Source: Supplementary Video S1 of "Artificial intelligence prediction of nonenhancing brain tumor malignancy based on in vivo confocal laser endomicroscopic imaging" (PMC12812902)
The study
The authors collect confocal laser endomicroscopy image sequences during surgery on patients whose brain tumors do not enhance on MRI, and test computer models that sort whole sequences or single images into high or low tumor grade.

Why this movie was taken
It is one example sequence, from a human tumor diagnosed by pathology as a multinodular and vacuolating neuronal tumor, WHO grade 1. A handheld probe touches the tissue. Fluorescein sodium (5 mg/kg, intravenous) stays in the extracellular space and makes the background bright; cells appear as dark round silhouettes. Single grayscale panel, no labels, clock or scale bar. The system takes about one image every 1.3 s; whether each movie frame is one image is not stated. Which of the two systems used (CONVIVO or Five1) is also not stated. Probe or brain movement and red blood cells can cause artifacts; blocky squares are probably video compression, not tissue.

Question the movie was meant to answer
What cell density, cell shapes and tissue background are visible, and how do they change across the sequence?

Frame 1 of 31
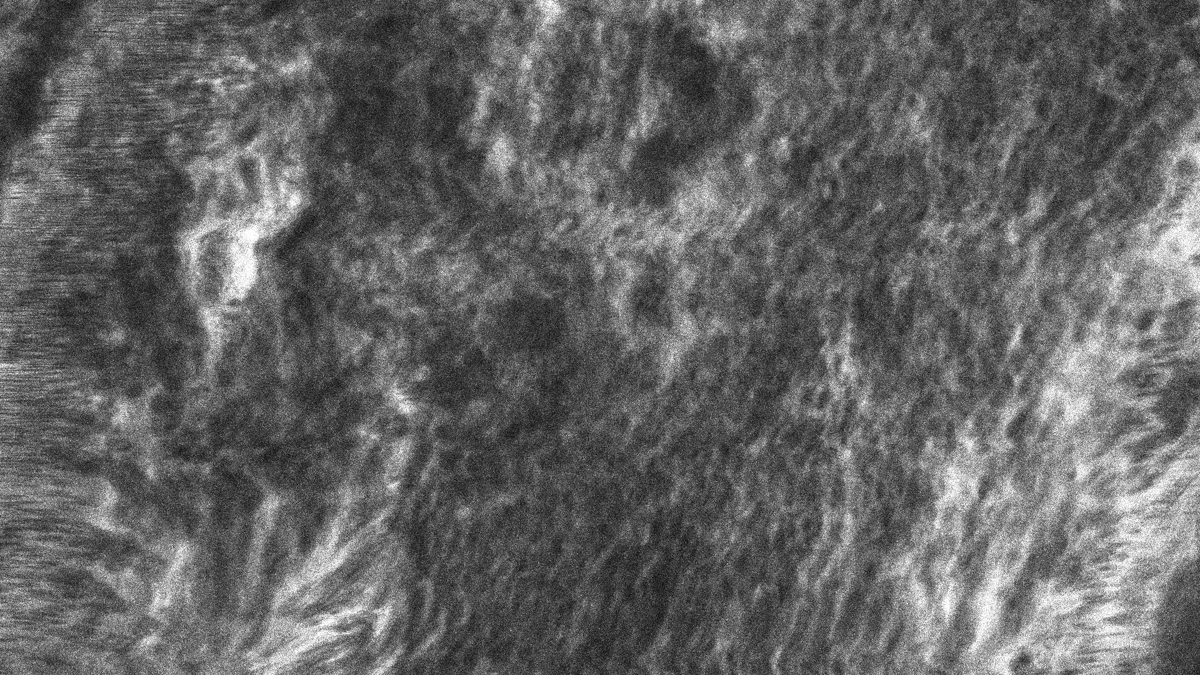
This is living human brain containing a multinodular and vacuolating neuronal tumor, a slow lesion that, in other work, consists of vacuolated neurons set in a fibrillar matrix, with fewer than 1% of cells proliferating (PMC3899932). Fluorescein is a small, water-soluble dye that intact cell membranes largely exclude. Once it escapes the vessels it fills the spaces between cells, so cell bodies stand out as dark silhouettes. Because this tumor did not enhance on MRI, its blood–brain barrier is probably fairly intact, and some of the dye may have entered through vessels injured by surgery. The sequence probes how densely cells are packed, what shape they have, and what lies between them.

At the start, the tissue is dominated by extracellular matrix rather than crowded cells. Dye fills a fine, mottled meshwork, and only a few larger, soft-edged dark patches interrupt it, including a rounded one near the middle that could be a neuronal cell body, a dye-poor vacuole or an out-of-focus cell cluster. Along the left margin, dye-filled material breaks into fine streaks lying along the scan lines, while tissue in those same lines does not. Something there is probably moving on its own, as red cells in blood would, within a vessel or over the surface. The broader slanted bands elsewhere may be fibers bent by probe motion, so fiber direction and cell shape are not yet reliable.

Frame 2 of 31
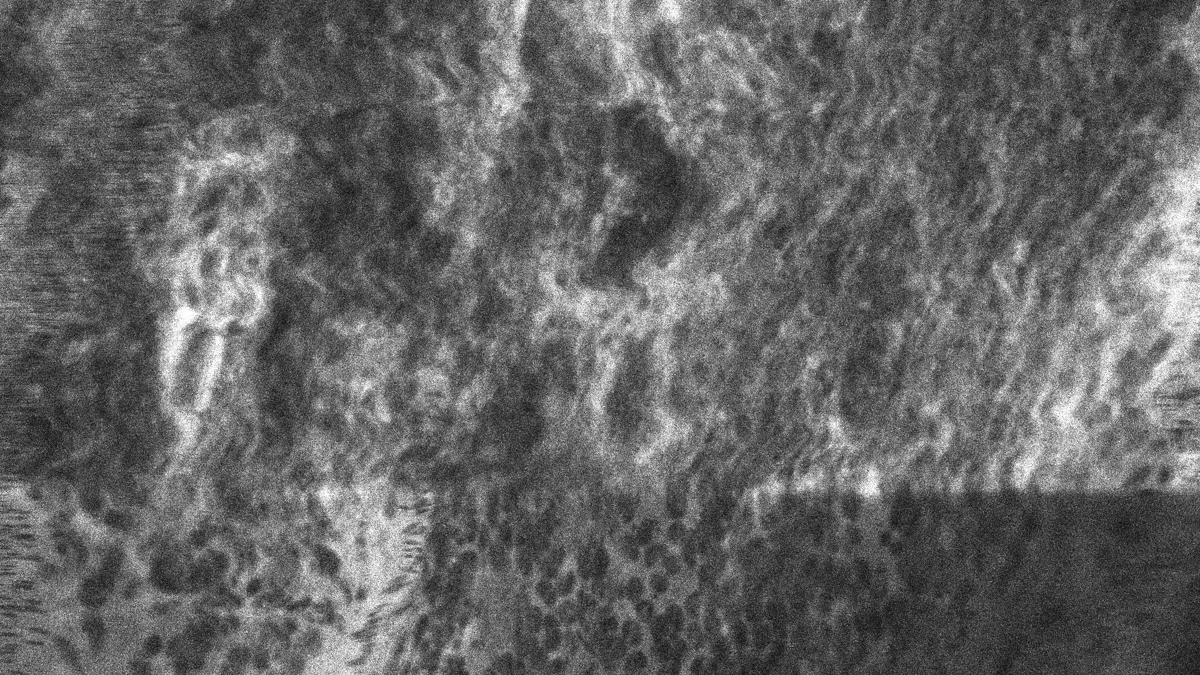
The view of the tumor changes partway through this image, so two scenes are joined at a sharp horizontal boundary that is a scan break, not a tissue border. The image below is sharp, so a step to another focal plane or a change in probe pressure is more likely than simple loss of contact. Above the break, the same fibrillar matrix persists: the large dark patches are still recognizable, slightly displaced and reshaped. Dye now outlines small oval compartments within the bright strand at the left, probably extracellular fluid around cells or processes brought into better focus.

Below the break, many small, rounded dark bodies lie in dye, some loose in smooth fluid, others clustered with only thin dye-filled gaps between them. If the field is 475 µm wide, as in the clinical system with this image shape (PMC6616132), they are typically about 8 µm across, the size of red blood cells. Such small dark outlines have been shown in rodent glioma to be red cells in many cases (PMC6616132). Some at the edge are streaked by movement. Small tumor cells remain possible, but this abrupt crowding should not be read as proliferation or as high tumor cellularity.

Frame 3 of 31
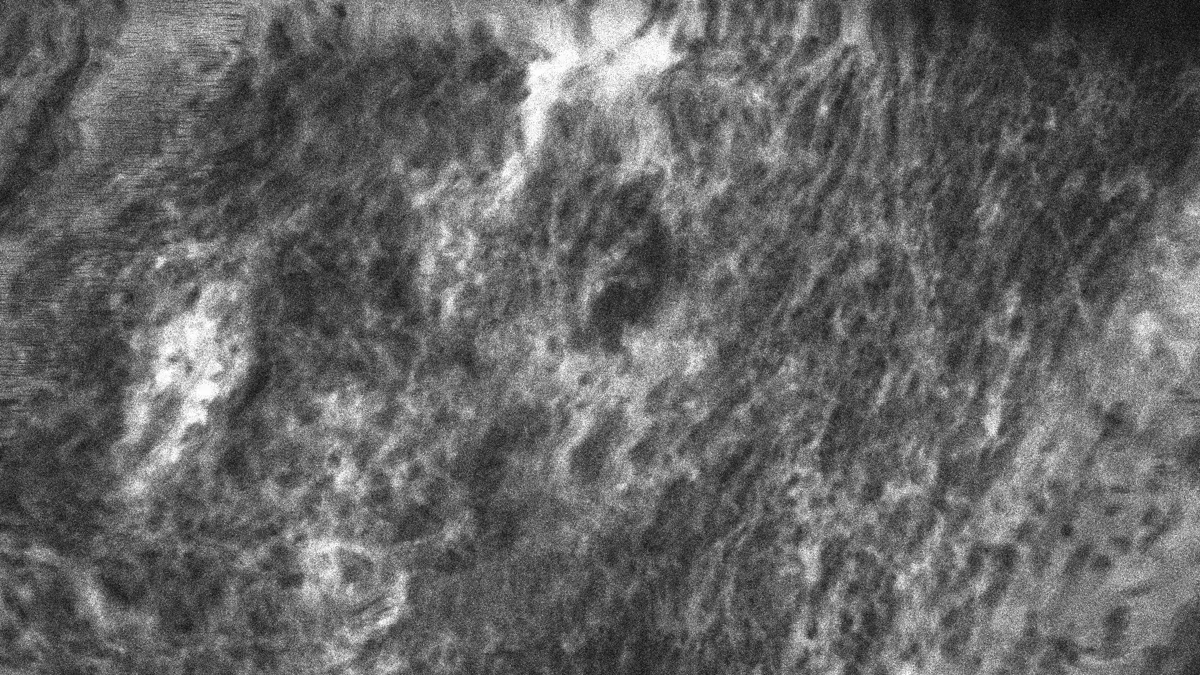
The tumor matrix fills nearly the whole field again, and the crowded rounded bodies of the last image are gone from below it. The large, curved dark patch in the center is still recognizable, a little lower and reshaped, so the probe has probably settled back onto nearly the same tissue at a slightly different position or depth. So quick a loss of crowding cannot be a change in tumor cellularity, and it strengthens the reading that those bodies were mostly loose blood cells.

Along the right margin, the mesh gives way to smooth, dye-rich fluid holding scattered small dark bodies, some smeared. These are probably red cells in a film where the probe does not press firmly on tissue, though small tumor cells cannot be excluded. Dye also collects in a branching strand at the upper center, perhaps a tissue cleft or a leaky vessel. Within the matrix, fine dark gaps are too indistinct to count as cells, and no densely packed cell sheet is visible.

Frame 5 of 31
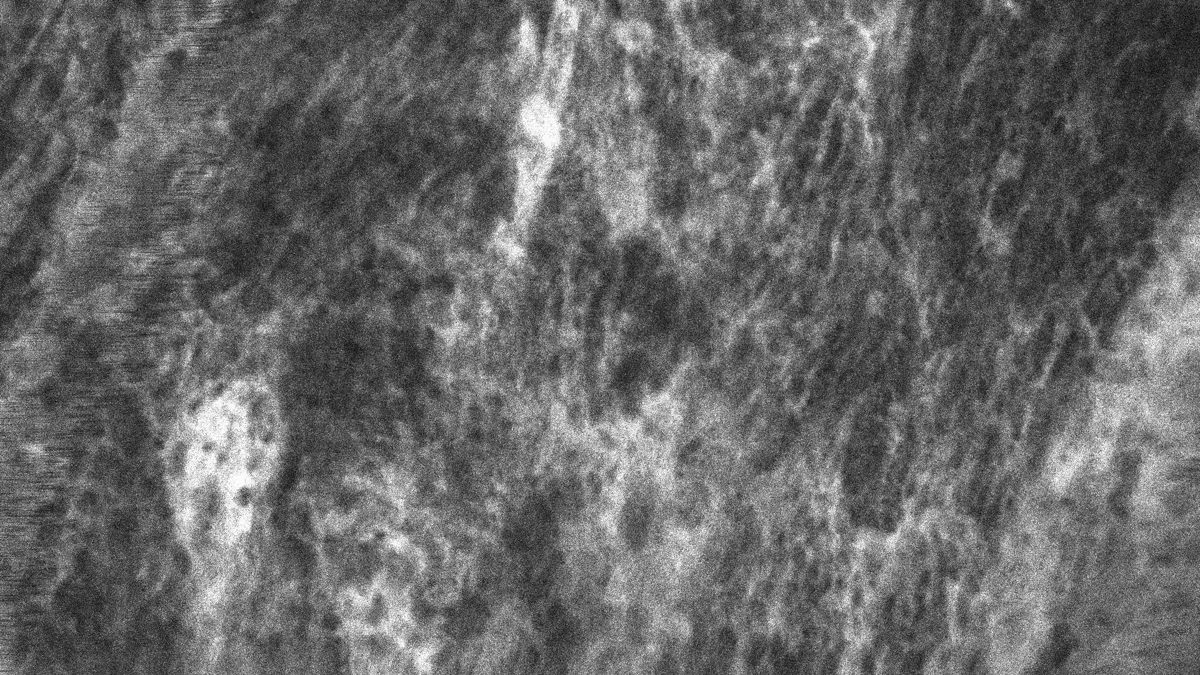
The tumor matrix itself shows no convincing change. The same landmarks slide down together and stretch or bend, as soft brain would under a shifting probe, so cell density cannot be said to have risen or fallen.

The dye-rich pocket at the left now has a rounded upper end and holds several small, dark, roundish bodies. They resemble those in the fluid at the right margin, so this may be a small vessel or a pool of leaked blood containing red cells. Small cells in a widened extracellular space would look similar, and no flow can be read through the motion. This makes the earlier reading of fluid-filled compartments less likely: the oval bodies exclude dye, and dye surrounds them.

The upper central strand is now narrow and beaded, which fits a vessel or cleft cut at another depth. The central dark patch has become diffuse and crossed by mesh, weakening the idea that it is one neuronal cell body. It is more likely a dye-poor or out-of-focus region.

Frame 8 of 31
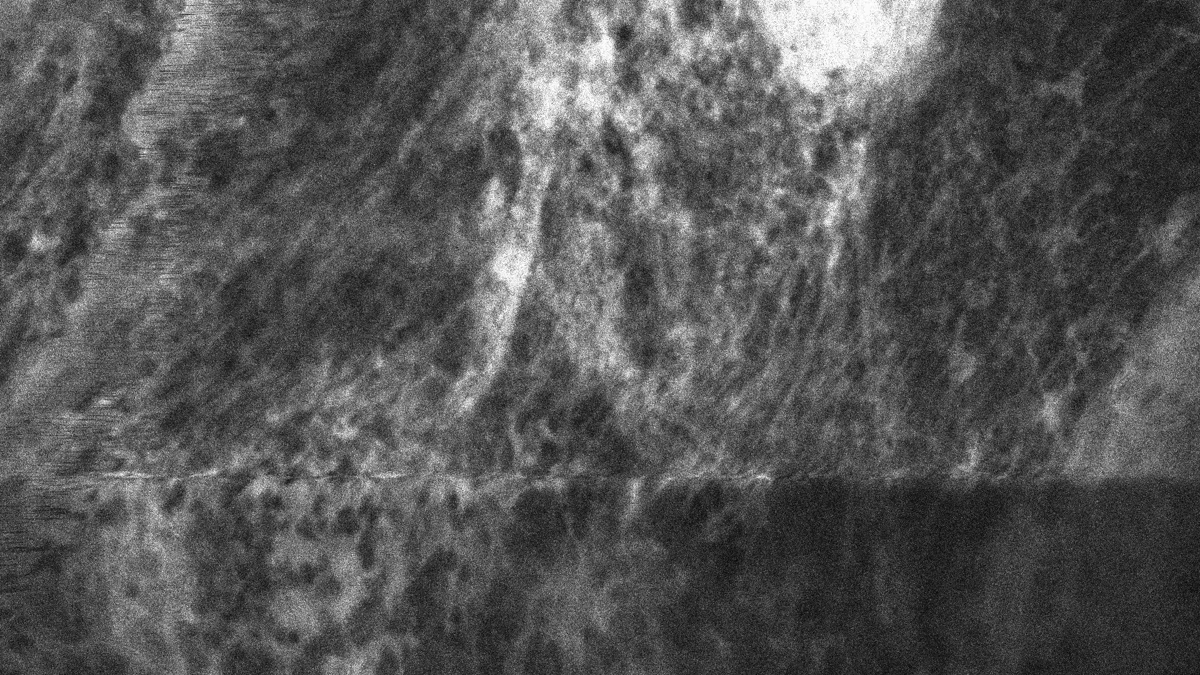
The tumor tissue is being dragged under the probe, exposing a more dye-rich region rather than changing its cellularity. The tapering strand moves down with its neighbors, and a very bright, smooth-edged pool enters beside it. This is probably fluorescein in leaked blood, surface fluid or a vessel. The adjacent mesh is also brighter, as if dye has spread from there between cells, though better focus could look the same. In this mesh, small dark silhouettes stand out, spaced apart rather than packed into a sheet.

To the left, an oblique band of dye-filled fluid separates this tissue from more tissue beyond it. Fine streaks lie along the scan lines inside the band but not in the tissue on either side, so red cells are probably moving there independently. The opposite bank is distinct and the near one gradual, with no crisp vessel wall. The pocket's bodies, in contrast, kept roughly the same arrangement before shear smeared it, favoring stationary cells or stagnant blood.

Below a new scan break, dark oval bodies lie close together in dye on the left, beside a dim area. They resemble those below the earlier break and are probably another focal plane, not local crowding.

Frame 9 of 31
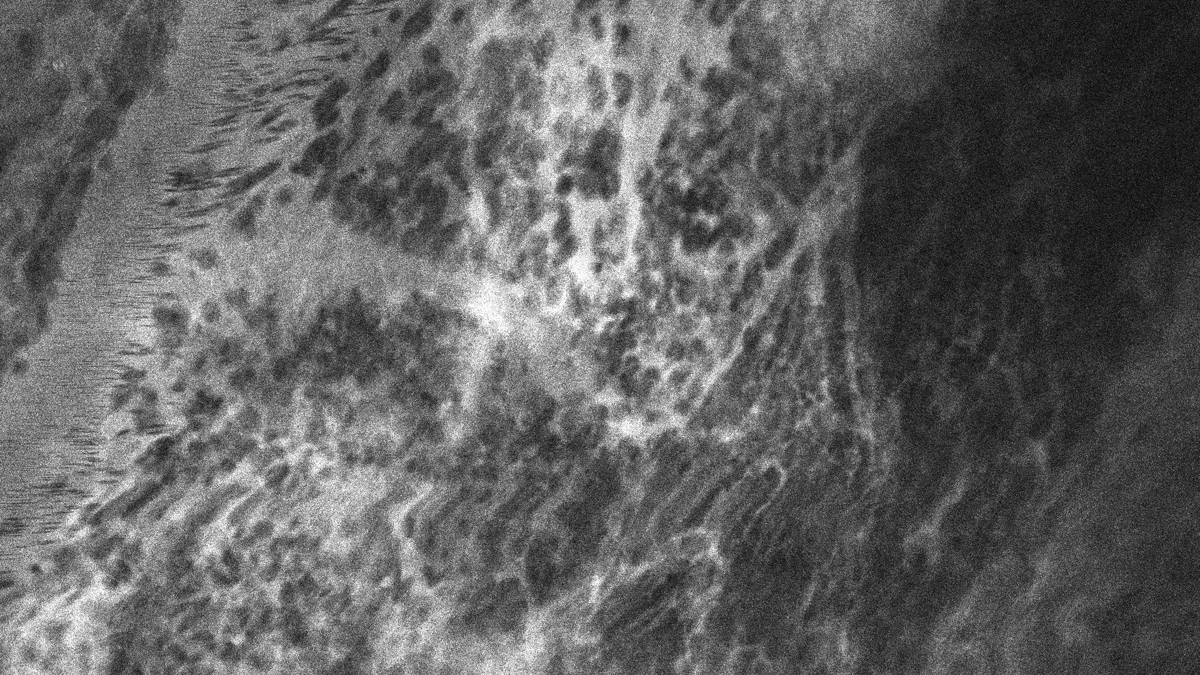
A different layer of the same field comes into view: the bright region, dim zone and fluid band keep their places, but fluorescein now surrounds many compact dark bodies. Some are single, others form short columns or grape-like clumps. The bodies below the last scan break were therefore probably an early view of this layer. If the field is 475 µm wide, they are typically about 8 µm across, like red blood cells, and several lie loose in smooth fluid. Many are probably red cells in blood at the tissue surface, although small glia or neurons of similar size cannot be excluded. The crowding came too fast for growth and should not be counted as tumor cellularity.

The fluid band at the left runs between two banks of tissue. Bodies beside the near bank are compact, those farther into the fluid are drawn into short streaks, and the core shows only fine lines. Such a gradient fits blood moving slowly at the edge and faster in the middle. No crisp vessel wall bounds it, so a vessel and blood running in a surface groove both remain possible.

The saturated pool is mostly out of view or focus. Faint mesh persists in the dim right side, so it is not a solid cell mass.

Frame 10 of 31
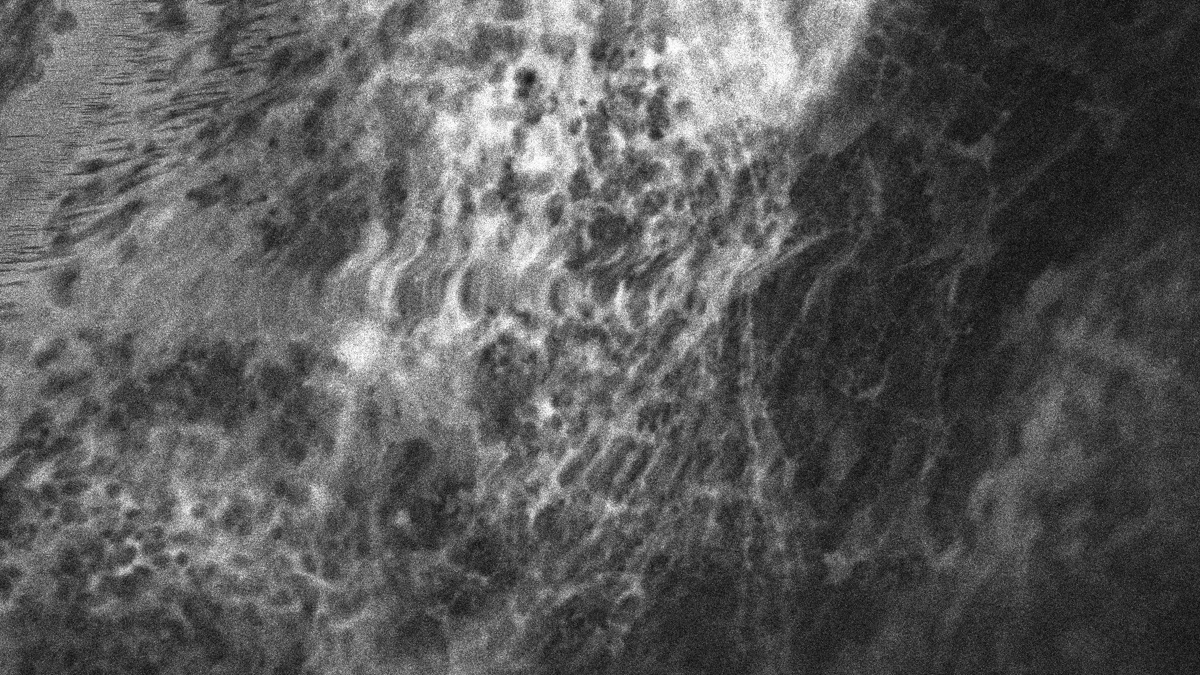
The tissue and the bodies lying on or in it slide under the probe together, so the bodies keep the same neighbors instead of dispersing. The bright dye junction, the dark clusters beside it and the paired strands at the edge of the dim region all shift together. The bodies are therefore held in place here, either as resident cells or as red cells settled and clumped in still blood. A band of bent, crescent-shaped bodies and wavy strands reflects movement during the scan, so those shapes are not cell morphology. Bodies in the fluid at the left stay streaked and probably move on their own.

Above the distorted band, dye separates dark round-to-oval bodies more clearly. Most are similar small bodies; the larger rounded shapes look like tight clusters, though a neuron could look the same. They are unevenly spread, with wide dye-filled gaps between groups.

The smooth dye pool beside them is bright and again in view. In the dim region, thin dye-filled borders now outline rounded compartments and branching strands, further evidence of sparsely stained tissue rather than a solid cell mass. Whether the compartments are cells or vacuoles is unresolved.

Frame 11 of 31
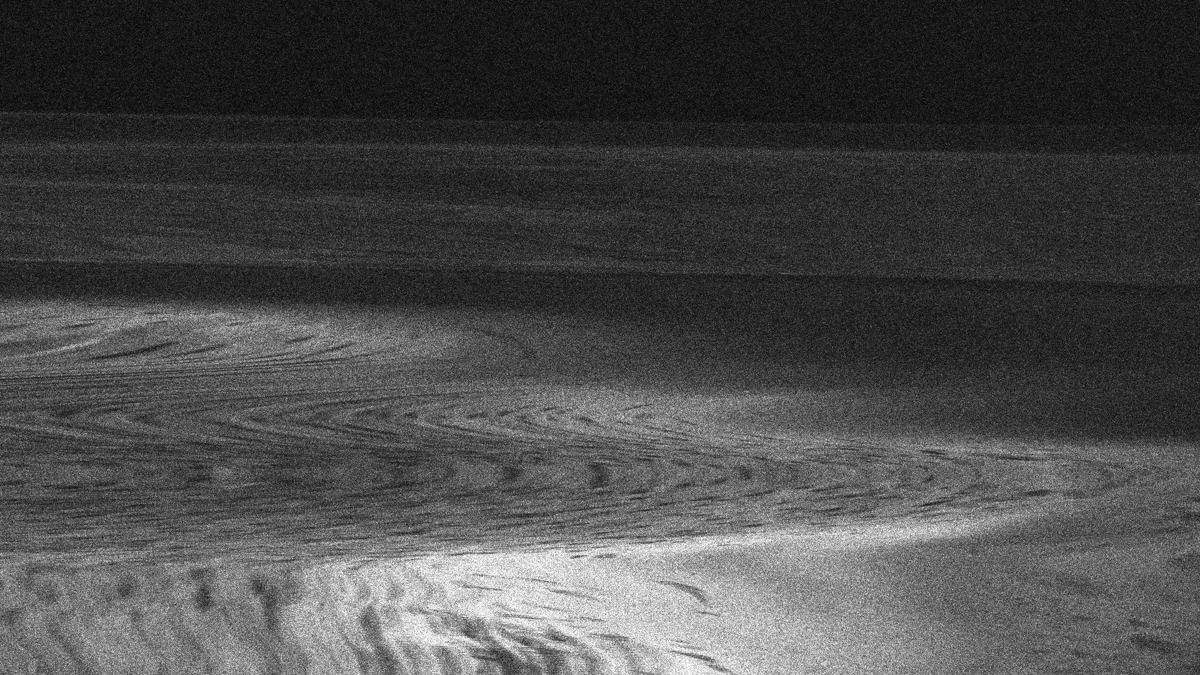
The tumor has briefly slipped out from under the probe and is then swept sideways beneath it, so this image says almost nothing about cell density or shape. The nearly black upper part, where the well-outlined cells lay a moment ago, probably has no dye-filled tissue in focus. It does not show that cells vanished or that fluorescein cleared.

As signal returns, dark bodies are drawn into long streaks and then nested chevrons. Each chevron probably records bodies carried one way and then back during a single scan; near the turning points a few look compact again. Their parallel paths show a shared displacement, which a sliding tissue surface or a film of blood could both produce.

Toward the end of the scan, dark bodies with wavy outlines sit in dye-rich matrix beside a smooth, very bright pool containing sparse, smeared bodies. The pool is probably fluorescein-containing fluid or blood with some red cells. Whether this is the earlier tissue edge or a new site cannot be told.

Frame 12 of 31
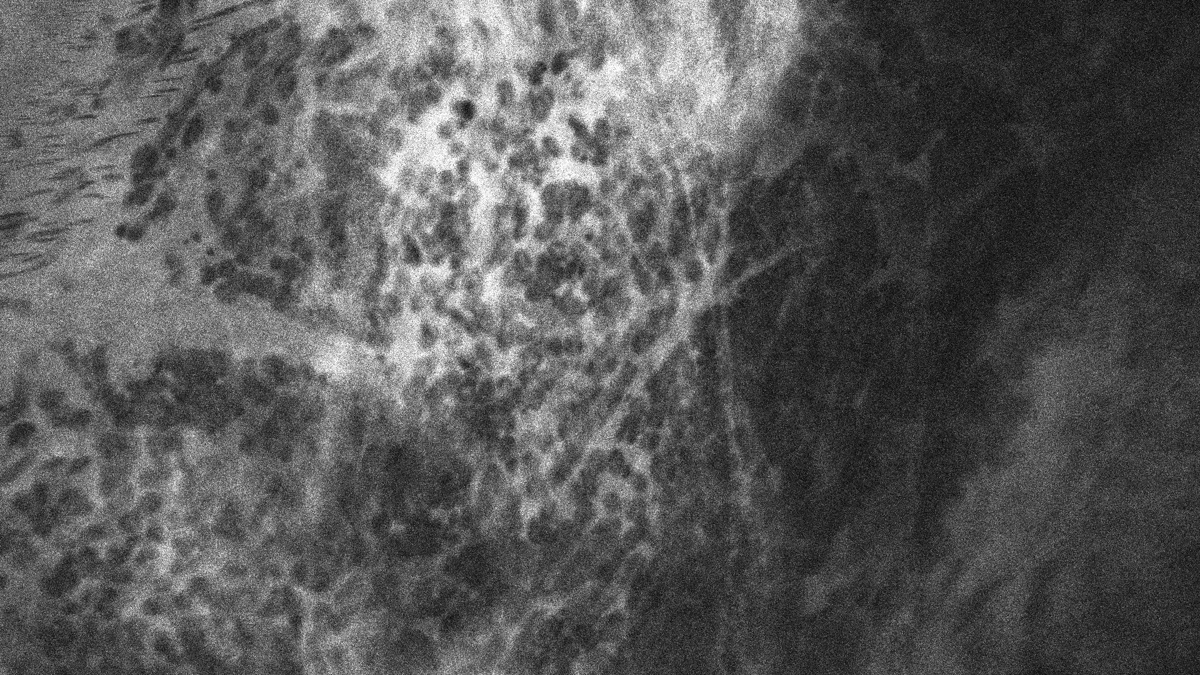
The probe is back on the same field, and the same layer is in focus: dark round-to-oval bodies fill bright dye beside a dim region crossed by thin branching strands. The strands, the wedge of smooth dye and the bright region keep their earlier arrangement, so the blackout was a slip or a change of focus rather than tissue change or dye loss.

Bodies in the smooth pool are drawn into short, parallel streaks, while tissue bodies in the same scan lines stay compact. The pool's bodies are therefore probably moving independently, as red cells suspended in fluid would. The held bodies are typically about 8 µm across if the field is 475 µm wide, and many lie in grape-like clumps surrounded by smooth dye. That fits red cells trapped or aggregated on the tissue at least as well as resident cells, so these well-outlined bodies are a poor guide to tumor cellularity.

They are locally crowded but patchy, with wide dye-filled gaps. The strands meeting at the dim region's edge may be small vessels or dye-filled clefts between fibers.

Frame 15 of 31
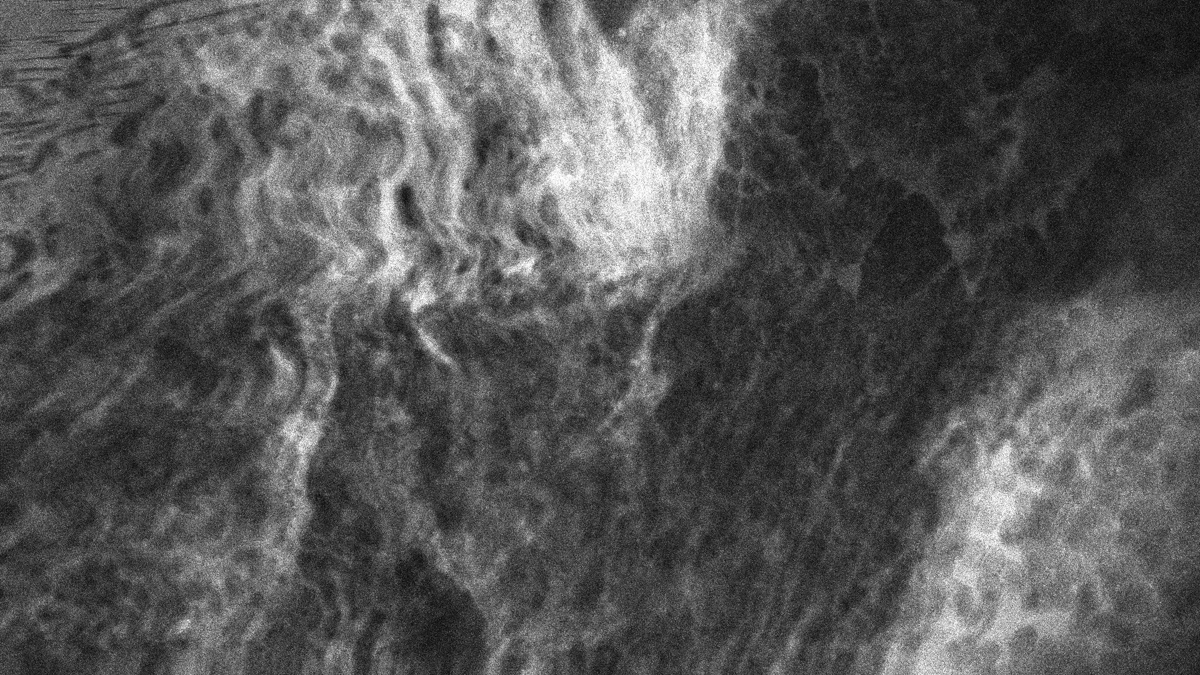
The field stays the same, but the layer in focus changes back to the fibrillar tissue seen earlier. Before the change, the dark clusters and converging strands shift together while keeping their neighbors. Many small round bodies have paler centers, and similar bodies lie loose or in small clumps in the smooth fluid, which favors red cells at the tissue surface; noise or focus could also lighten centers. At the fluid's edge, some are drawn into long, slanting dark strands, which are probably moving red cells and not cell processes.

Partway through the last scan, shear bends the dye-rich matrix into waves, and the tapering strand beside a large dark patch reappears in dim, fibrillar tissue with few distinct bodies. The loss of bodies is therefore a change of focal plane, not cell loss.

In the dim region, thin dye-filled borders meet at triangular nodes around rounded or angular dark spaces. These could be cell bodies, dye-poor vacuoles of the kind known in this tumor, or gaps between processes. Farther along, formerly hazy tissue brightens to reveal spaced dark ovals in mesh, as expected if the other plane had hidden its structure.

